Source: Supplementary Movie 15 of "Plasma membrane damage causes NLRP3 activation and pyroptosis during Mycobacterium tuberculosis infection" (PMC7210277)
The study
The authors infect human macrophages, mainly the THP-1 cell line, with Mtb and use live single-cell imaging to study host membrane integrity, inflammasome activation and cell death.

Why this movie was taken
It is one of two confocal time-lapse movies of reporter cells infected with Mtb. The cells are THP-1 macrophages expressing mNeonGreen-ALG-2 (green) and galectin-3-mScarlet (magenta); the bacteria express BFP (blue). ALG-2 is a calcium-binding protein that is recruited to damaged plasma membrane when calcium enters. Galectin-3 binds sugars normally confined to the inside of the phagosome, so its accumulation marks ruptured phagosomes. No inhibitor or knockdown is mentioned. Single merged panel. The printed clock runs from 0.00 to 148.00 min in the usable frames; it is not stated whether zero is the time of infection. The frame interval is not given for this movie (typically 30-45 s for confocal in this study). Scale bar 10 µm.

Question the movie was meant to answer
Do the ALG-2 and galectin-3 signals change during infection, and if so when, and where relative to the bacteria and to each other?

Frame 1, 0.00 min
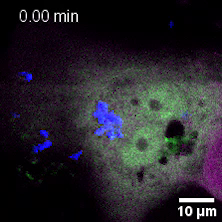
The central macrophage holds a large clump of Mtb, roughly 8 by 11 µm, and shows no sign yet of membrane damage around it. Macrophages take bacteria into phagosomes, whose membrane separates them from the cytosol. Mtb can breach that barrier; in other work this involves its ESX-1 secretion system and the lipid PDIM. The two reporters probe different steps. ALG-2 is soluble until local calcium rises, then binds to injured membrane, where it can help recruit ESCRT repair machinery. Galectin-3 can reach lumenal sugars only once a hole is large enough to let protein through. Their order and position should therefore help separate limited leakage from frank rupture.

At this point both reporters are diffuse through the cytoplasm, with neither a rim nor puncta on the clump, so any breach is below detection. ALG-2 is relatively enriched in two areas with round dark inclusions, probably nuclei or nuclear lobes with nucleoli. Nearby vacuoles exclude both probes, as intact compartments would. A brighter ALG-2-channel patch lies among these vacuoles, away from the clump; it could be local recruitment or autofluorescent material. Smaller bacterial groups lie in or beyond the cell's dim margin, so whether they are internalised is unclear. A neighbouring cell expresses much more galectin-3, uniformly, which reflects reporter level rather than damage.

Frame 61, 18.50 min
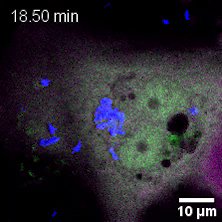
The macrophage is gathering its smaller bacterial groups toward the main Mtb clump, still with no sustained sign of membrane damage on bacteria. Peripheral groups move inward by about 2-5 µm while the clump barely shifts, so this is not whole-field drift. Dynein-driven phagosome transport would fit; retrograde flow carrying surface-bound bacteria could also do it. Diffuse reporter signal now extends more clearly around these groups, suggesting that the cell margin has spread or thickened there. A small group appears beside the clump by about 6 min and is against it by 15 min, and another emerges below. Both probably moved into the focal plane, as growth is far too slow.

ALG-2 and galectin-3 stay mostly diffuse around the clump. One ALG-2 spot, about 1 µm or less and roughly twice as bright as the cytosol, flickers beside the lower nucleus between about 12.6 and 17 min. It could be a brief local calcium response, but it touches no bacteria and leaves no trace. A faint pale halo on one peripheral group near 9 min is gone by 12 min, too brief and weak to call recruitment. The largest vacuole widens from about 5 to 6 µm but still excludes both probes, while the ALG-2-channel patch beside it persists, favouring pre-existing material over a new injury response.

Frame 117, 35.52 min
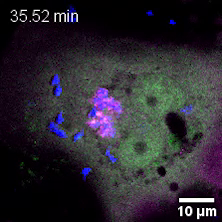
The phagosomal membrane around the main Mtb clump ruptures in at least two steps. Galectin-3 is absent at 24 min but coats the lower half by 27 min, so cytosolic protein has reached lumenal sugars through large breaches. The coat's edge holds through about 29.6 min, then galectin-3 reaches the upper half by 33 min and covers most of it by 35.5 min; one lobe at the clump's outer side stays largely negative. Free diffusion through a single shared lumen should have labelled the whole clump sooner, so the bacteria probably occupy several compartments, or tightly packed domains, that fail separately.

ALG-2 shows no clear rim before galectin-3 arrives, though a brief pulse between sampled moments could be missed. Paler spots within the coat may contain some ALG-2, but overlapping signals make this uncertain. The smaller bacterial groups remain galectin-3-negative, so damage is local. The macrophage still retains its diffuse cytosolic reporters, arguing against gross plasma-membrane rupture.

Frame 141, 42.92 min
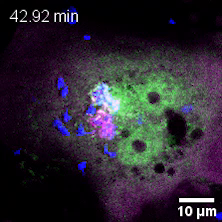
The macrophage now mounts an ALG-2 response on part of the ruptured clump, about 6 min after galectin-3 reached that region. ALG-2 is absent at 38.1 min, appears on the nucleus-facing edge of the upper half by 39.2 min, then spreads across that half. A haze in adjacent cytosol flares at 39.2, subsides at 40.7 and returns more strongly from 41.8 min, suggesting repeated calcium bursts. By 42.9 min, ALG-2 has also brightened over the nuclei while the periphery looks relatively depleted, consistent with redistribution.

The lower half ruptured first yet stays essentially ALG-2-negative, so phagosome rupture alone does not explain recruitment. A second injury, probably to plasma membrane touching the upper bacteria, could admit calcium locally; release from internal stores remains possible without a calcium or membrane marker. The outer lobe and smaller groups lack both reporters. Retained diffuse galectin-3 argues against lysis, and whether ALG-2 is achieving repair cannot yet be judged.

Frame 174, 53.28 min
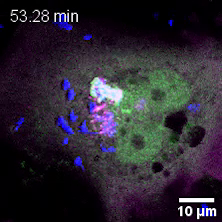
A separate small Mtb compartment ruptures deep in the macrophage, between the two nuclear regions, while ALG-2 becomes concentrated on the upper half of the main clump. The small bacterial group comes into view as it moves about 4 µm toward the upper nuclear region. It is galectin-3-negative at 46.3 min, positive at 48.1 and dimmer by 53.3, perhaps because it leaves focus. Its bluish-green tint at 46.3 min could include early ALG-2, but the high surrounding signal prevents a firm call.

On the upper half, ALG-2 forms a dense, continuous coat as the adjacent haze and nuclear signal fade. The widespread calcium response has probably eased, while recruitment persists at the injury, which suggests ongoing damage or stable repair assemblies rather than completed repair. The lower half still shows galectin-3 with little ALG-2, and its coat becomes patchier as a narrow gap opens above it. The peripheral groups remain galectin-3-negative, and retained cytosolic reporters still argue against lysis.

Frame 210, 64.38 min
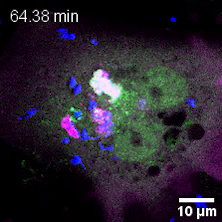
The macrophage loses two more Mtb compartments in turn, and the first shows a clear sequence of galectin-3 followed by ALG-2. A small peripheral group, bare at 53.3 min, carries galectin-3 by 53.7 and is engulfed by 54.8. The coat lasts about 3 min: it is still bright at 55.9, thins at 56.2 and is gone by 56.6, although its bacteria stay in focus. The bacteria have probably shed or lost the glycan-bearing membrane around them. The deep group's earlier dimming may therefore also be galectin-3 loss rather than defocus.

ALG-2 rises weakly on these bacteria from about 55.5 min, drops back as the galectin-3 coat disappears, then builds a punctate partial ring by 58.5 that persists. This suggests calcium-dependent binding to remaining or neighbouring damaged membrane, beginning about 2 min after rupture. The adjoining elongated group stays galectin-3-negative through 64.0, then is densely coated at 64.4. Its proximity to the ALG-2 spots hints at local spread of injury, but independent rupture is possible.

ALG-2 stays on the main clump's upper half and becomes more granular in nearby cytosol. Other peripheral groups remain unlabelled, and the cell keeps its diffuse reporters, so damage remains focal.

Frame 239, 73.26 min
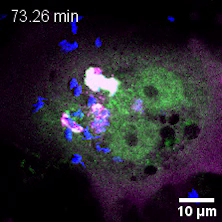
The macrophage loses another Mtb compartment and repeats the galectin-3-then-ALG-2 sequence on the elongated group. A bacterial group beside the upper nucleus, far from the main clump, is bare at 65.1 min and galectin-3-positive at 65.5. It has lost the coat by 67.7, while its bacteria are still visible with a slight ALG-2 tint, and then leaves the focal plane. Its distance argues for independent rupture there rather than spreading injury. The adjacent irregular vacuole shrinks over 67-68.5 min, perhaps by draining or splitting.

The elongated group's galectin-3 is still dense at 65.9 min, after a thin galectin-3-positive tubule looped out of it for under a minute, so damaged membrane can be drawn away from the bacteria. ALG-2 joins at its edge from about 67.3, some 3 min after rupture, while galectin-3 thins to a partial rim that exposes the bacteria.

ALG-2 also rises over both nuclei at 67-69 min, then partly subsides, consistent with another calcium pulse. Within this pulse a small galectin-3-negative group touching the elongated one gains modest ALG-2 at 68 min that later fades. The upper part of the main clump's lower half turns paler, so limited ALG-2 recruitment may be starting there. Other peripheral groups stay unlabelled, and the cytosolic reporters remain.

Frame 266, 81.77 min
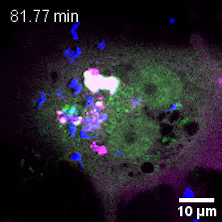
The macrophage loses one more Mtb compartment, while several earlier ruptures progress to galectin-3 loss. The small group just below the main clump is bare at 77.7 min and densely galectin-3-coated at 78.8, so large breaches opened within about a minute. It remains coated without clear ALG-2 at 81.8 min, fitting either the usual lag or rupture without a detectable calcium response.

The elongated group's coat has condensed into separate patches that leave bacteria exposed between them. Galectin-3 also thins over the main clump's lower half, surviving mainly as an upper cap; damaged membrane is probably being fragmented or removed. ALG-2 brightens on the neighbouring group that had already lost galectin-3, so calcium-dependent recruitment continues there, whereas ALG-2 over the nuclei fades as the wider calcium pulse probably eases.

Another group comes into view beside the vacuoles from about 76 min, with possible ALG-2 at its tip but no galectin-3. Autofluorescent material nearby makes that uncertain. Retained cytosolic reporters still argue against lysis.

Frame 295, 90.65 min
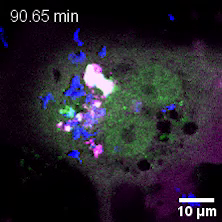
The macrophage mounts a fresh, local ALG-2 burst around bacteria whose compartment had already ruptured and lost galectin-3. ALG-2 is confined to a few spots there through about 88.4 min, flares at 88.8-89.2 as a haze several micrometres wide, and by 90.7 has contracted into a larger punctate cluster. No new galectin-3 accompanies it, and the nuclei brighten little. A brief, local calcium entry is therefore likely, perhaps through plasma membrane touched by these bacteria, with ALG-2 retained on the injury afterwards; calcium release from stores is also possible. This supports calcium-linked injury being separable in time from phagosome rupture.

The group below the main clump has gained only faint ALG-2 about 12 min after rupture, while its galectin-3 coat breaks up and exposes bacteria. Recruitment there is far slower than the 2-3 min lag at other groups, so any calcium signal at this rupture is probably small. Bacteria beside the main clump form a larger group by 90.7 min, through gathering or entering focus, yet remain unlabelled. The cell keeps its cytosolic reporters.

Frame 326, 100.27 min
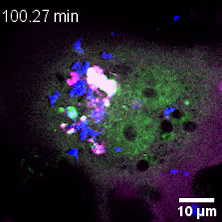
The macrophage loses another Mtb compartment, this time within the enlarged bacterial group beside the main clump. Its upper end is bare at 95.5 min and densely coated with galectin-3 within the next half minute, forming a compact, notched patch that stays nearly unchanged to 100.3. Bacteria directly above and below remain unlabelled, so touching bacteria probably occupy separate compartments, and one rupture need not quickly spread to the next. No ALG-2 is evident there yet, consistent with galectin-3 coming first.

ALG-2 flares again around the previously ruptured bacteria at about 95.5 min, then settles into a partial ring with a detached spot, suggesting renewed calcium entry followed by retention at damaged membrane. ALG-2 also keeps building on the group below the main clump and forms distinct spots inside its galectin-3 coat by 98-100 min, about 20 min after rupture. Recruitment can thus follow phagosome rupture slowly, without a visible flare. An ALG-2-positive spot also appears near the vacuoles without galectin-3, though its cause is unclear. The cell retains its cytosolic reporters.

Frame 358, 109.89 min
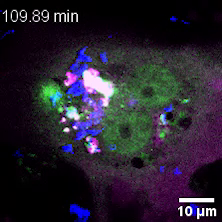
The macrophage responds to a new calcium-linked injury at a peripheral Mtb group that never showed galectin-3. These bacteria are bare through 108.8 min; ALG-2 rises beside them at 109.2, and by 109.9 forms a haze 6-7 µm wide, biased toward the cell margin, and coats part of the group. The nuclei do not brighten, so the signal is local. A strong ALG-2 response without earlier galectin-3 breaks the usual order: frank phagosome rupture is apparently not a prerequisite. Local plasma-membrane damage by surface-bound or tightly apposed bacteria is the likeliest cause, though a small phagosomal leak releasing calcium could also do it.

Earlier in the interval a wider calcium pulse probably occurred: ALG-2 over both nuclei rises by roughly a quarter to a half at 100.6-101.5 min, then fades over about 8 min. In step with it, one vacuole between the nuclei and the cell's far side shrinks and is lost by about 102 min. ALG-2 marks the adjoining bacteria, and a diffuse galectin-3 patch, set apart from the galectin-3-rich neighbour, fills the vacuole's former place by 103.6. Collapse of the vacuole with membrane damage is likely, but the order of calcium rise and collapse is not resolved.

ALG-2 remains on older injuries and keeps building in the lower galectin-3 coat. Cytosolic reporters remain, so damage is still focal.

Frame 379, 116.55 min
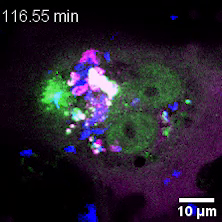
The macrophage is now failing to shut off the calcium-linked injury at its margin while it loses three more Mtb compartments. ALG-2 around the peripheral group spreads from about 6-7 to 9 µm, mostly by 112 min, then holds and turns granular. Earlier flares faded within minutes, so calcium is probably still entering here or repeatedly refilling the region. The granules may be ALG-2 on injured plasma membrane, but in other cells calcium also drives it onto ER exit sites (PMC10907313). The bacteria gain no galectin-3 coat: their faint rise stays far below that of ruptured compartments and may be spillover from the intense ALG-2. This strengthens the case for plasma-membrane damage without frank phagosome rupture, though a trace of galectin-3 cannot be excluded.

Galectin-3 coats half of the group beside the main clump by about 110.6 min, a group below the lower nucleus by 114.3, and the far tip of the enlarged group by 115.1. Unlabelled bacteria between these sites again suggest separate compartments. The earlier notched patch pales at its lower end, consistent with late ALG-2 arrival. Retained cytosolic reporters still argue against lysis.

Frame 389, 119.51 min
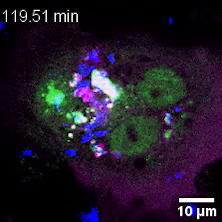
The macrophage suddenly loses soluble ALG-2 from its cytosol, the first decline that is not confined to bacteria. Cytosolic ALG-2 above the nuclei holds through 118.8 min, then roughly halves by 119.5, with smaller falls elsewhere; diffuse galectin-3 drops by about a fifth there, and nuclear ALG-2 dims only slightly. The neighbour's galectin-3 barely changes, arguing against bleaching. Water entry that dilutes the cytosol, or early leakage through the plasma membrane, would fit; calcium could also be moving ALG-2 onto membranes. Galectin-3 falls at several distant ruptured compartments in the same step. A focus shift may contribute, so it is too early to call those sites cleared.

Just before this, the rupture beside the main Mtb clump extended. Galectin-3 there is confined to one oval patch at 116.6 min, then reaches the adjoining bacteria toward the clump's lower half by about 118.0. The breach has either spread within a partly divided compartment or opened the one next to it, and no clear ALG-2 has joined.

The marginal ALG-2 response stays about 9 µm wide through 118.8 min, then shrinks to a bright core with scattered specks, about 7 µm in all. Because cytosolic ALG-2 falls at the same moment, this need not mean that calcium entry is easing or the injury repaired.

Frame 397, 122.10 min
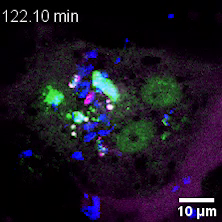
The macrophage now fails as a whole: both nuclei round up and shrink in profile while its cytosol spreads outward and keeps losing soluble reporter. The lower nucleus goes from about 14 to 10-11 µm across, mostly after 121.7 min, and the upper one from about 13 to 11 µm. Macrophage cytosol meanwhile displaces the galectin-3-rich neighbour along the lower margin. Cytosolic ALG-2 above the nuclei is down to about a quarter of its level at 118.8 min and galectin-3 to about 60%, while the neighbour stays bright. Swelling with nuclear condensation and dilution or leakage fits the approach to lytic death. A plane moving toward the nuclear tops could also shrink their profiles, so this needs confirming. The steeper fall of ALG-2 may include calcium-driven binding to membranes.

The upper half of the main clump loses galectin-3 by about 120.6 min but keeps a sharp ALG-2 coat. Because the probes separate at one site, focus alone does not explain the loss. Beside the clump, galectin-3 shrinks back to one oval patch, exposing bacteria. The marginal ALG-2 haze fades around a persistent 5-6 µm core in step with the cytosolic loss, so it cannot be read as easing calcium entry.

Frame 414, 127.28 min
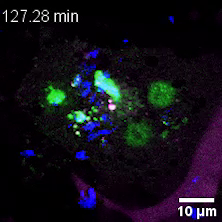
The macrophage is now probably dying lytically: it swells, its nuclei condense and its cytosolic reporters drain away. Both nuclei contract abruptly from about 11 to 7-8 µm within the half minute to 122.5 and stay small, with less distinct nucleoli; ALG-2 becomes denser in the upper nucleus but not in the lower. That persistence argues against a passing focus shift. A smooth, nearly reporter-free bulge then widens at the lower margin and pushes back the neighbour, as expected when water enters a cell that has lost ionic control.

The cytosolic ALG-2 that remained falls to near background, and diffuse galectin-3 roughly halves, over the next five minutes while the neighbour stays bright, arguing against bleaching. Leakage through a permeabilised plasma membrane is likely, with dilution contributing. Gasdermin pores or direct bacterial damage could start it, but neither is measured; in other macrophages gasdermin pores coincide with swelling and precede lysis (PMC5682879). ALG-2 stays on the main clump and in a compact marginal core, so it is bound there, yet recruitment has not saved the cell. Galectin-3 beside the clump also disappears by 122.8 min.

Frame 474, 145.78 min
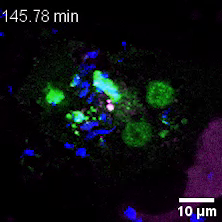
The macrophage has now become an inert corpse, confirming lytic death. Its main clump, ALG-2-positive granules and bare bacteria hold their arrangement for more than 18 minutes, showing that the transport that had been shifting Mtb groups has stopped. The last diffuse galectin-3 drains away, while ALG-2 stays on the clump, marginal core and both small nuclei. With almost no soluble ALG-2 left to replace it, this pool must be tightly bound, probably held by calcium equilibrating with the medium, so it no longer indicates active repair. Likewise, bacteria that stay galectin-3-negative can no longer be read as enclosed, because little free probe remains.

The galectin-3-rich neighbour is alive and motile: it withdraws its lower process, and a bacterial group at its tip travels about 13 µm with it, without galectin-3 or ALG-2 recruitment. Its continued retreat suggests that its own motility, not only pushing by the bulge as I proposed, cleared that margin. A small Mtb group appears near the corpse's lower edge by 136.5 min and stays, probably having drifted in and settled.

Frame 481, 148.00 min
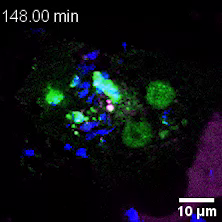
The macrophage remains an inert corpse, with no further injury response. Its ALG-2-positive clump, granules and condensed nuclei keep their shape and brightness over these two minutes, so the bound ALG-2 exchanges little or is held in calcium-loaded, aggregated material. Two rounded bodies beside the main clump still carry galectin-3 with some ALG-2, probably damaged membrane whose exposed glycans keep galectin-3 bound after the soluble pool drained. Bacteria inside the corpse stay put, whereas a few beyond its edge appear and vanish between moments, as loosely attached or floating Mtb would. The neighbour's margin shifts by only 1-2 µm, and it keeps its diffuse galectin-3, so its membrane remains intact.

Across the movie, galectin-3 usually reached Mtb compartments before ALG-2, but the marginal group recruited ALG-2 without it. Phagosome rupture and calcium-linked injury are thus separable, and both preceded this cell's lysis; which injury caused death is unresolved.

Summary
The macrophage holds Mtb in phagosomes, and two reporters test their integrity: galectin-3 binds lumenal sugars once a phagosome ruptures, while ALG-2 binds injured membrane when calcium rises. Both are diffuse at 0 min as the cell gathers bacteria inward. Galectin-3 coats the main clump's lower half by 27 min, from a first spot at 25.2, and its upper half by 33-35.5 min. ALG-2 joins the upper half from 39 min and forms a dense coat by 53 min. Smaller compartments then rupture one by one from about 48 to 118 min. Several lose galectin-3 within minutes, and some gain ALG-2. Wider calcium pulses, read as ALG-2 rises over the nuclei, recur near 43, 68 and 101 min, the last with collapse of a vacuole. At 109.2 min a marginal group recruits ALG-2 without a galectin-3 coat, and this response expands to about 9 µm. From about 119 min cytosolic ALG-2 falls abruptly, the cell swells, both nuclei shrink near 122 min and galectin-3 drains, indicating probable lytic death. By 148 min it is an inert corpse with bound ALG-2, beside a living neighbour. Damage was thus focal and cumulative before the cell-wide collapse, and recruitment did not save the cell.

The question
Yes, both signals change, and both concentrate at bacteria. Galectin-3 usually comes first: by 6 min on the main clump's upper half (33 then 39.2 min), and by about 2-3 min at small groups (53.7 then 55.5; 64.4 then 67.3). One group below the clump, ruptured near 78.5 min, gained ALG-2 only slowly over about 20 min. The clump's lower half ruptured first but gained little ALG-2 for a long time, and the marginal group gained strong ALG-2 without a galectin-3 coat from 109.2 min; a companion movie of the same reporters also shows ALG-2 on bacteria without galectin-3. The signals therefore overlap but are separable. The movie clearly answers whether and where. It answers timing only partly: pulses shorter than the 22 s frame interval could be missed, overlapping signals hide weak recruitment, and zero may not be infection. ALG-2 cannot show which membrane leaked, and one cell cannot establish what caused death.

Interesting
1. Galectin-3 coats can vanish within about 1 min while the bacteria remain (bright at 55.9, gone by 56.6 min), or break into patches; one compartment briefly drew out a galectin-3-positive tubule. Damaged membrane may be shed or removed. I am fairly sure of the loss, less so of the mechanism. Test with a phagosomal membrane marker, volumetric imaging, and correlative electron microscopy.

2. Touching bacteria rupture separately, as around the notched patch at 95.8-100.3 min. They may occupy separate compartments, or differ in ESX-1 activity. Moderately sure, as one plane can hide connections. Test with a membrane marker or lumenal photobleaching, and an ESX-1 mutant.

3. The large marginal ALG-2 response precedes the fall in cytosolic ALG-2 by about 10 min and nuclear collapse by about 13 min, without a galectin-3 coat while soluble probe is available. Persistent plasma-membrane injury there may have triggered death, but the timing is only correlative, so I am unsure. Test with a calcium indicator, an impermeant dye and a plasma-membrane marker, with and without external calcium, plus gasdermin D or NLRP3 inhibition across many cells.

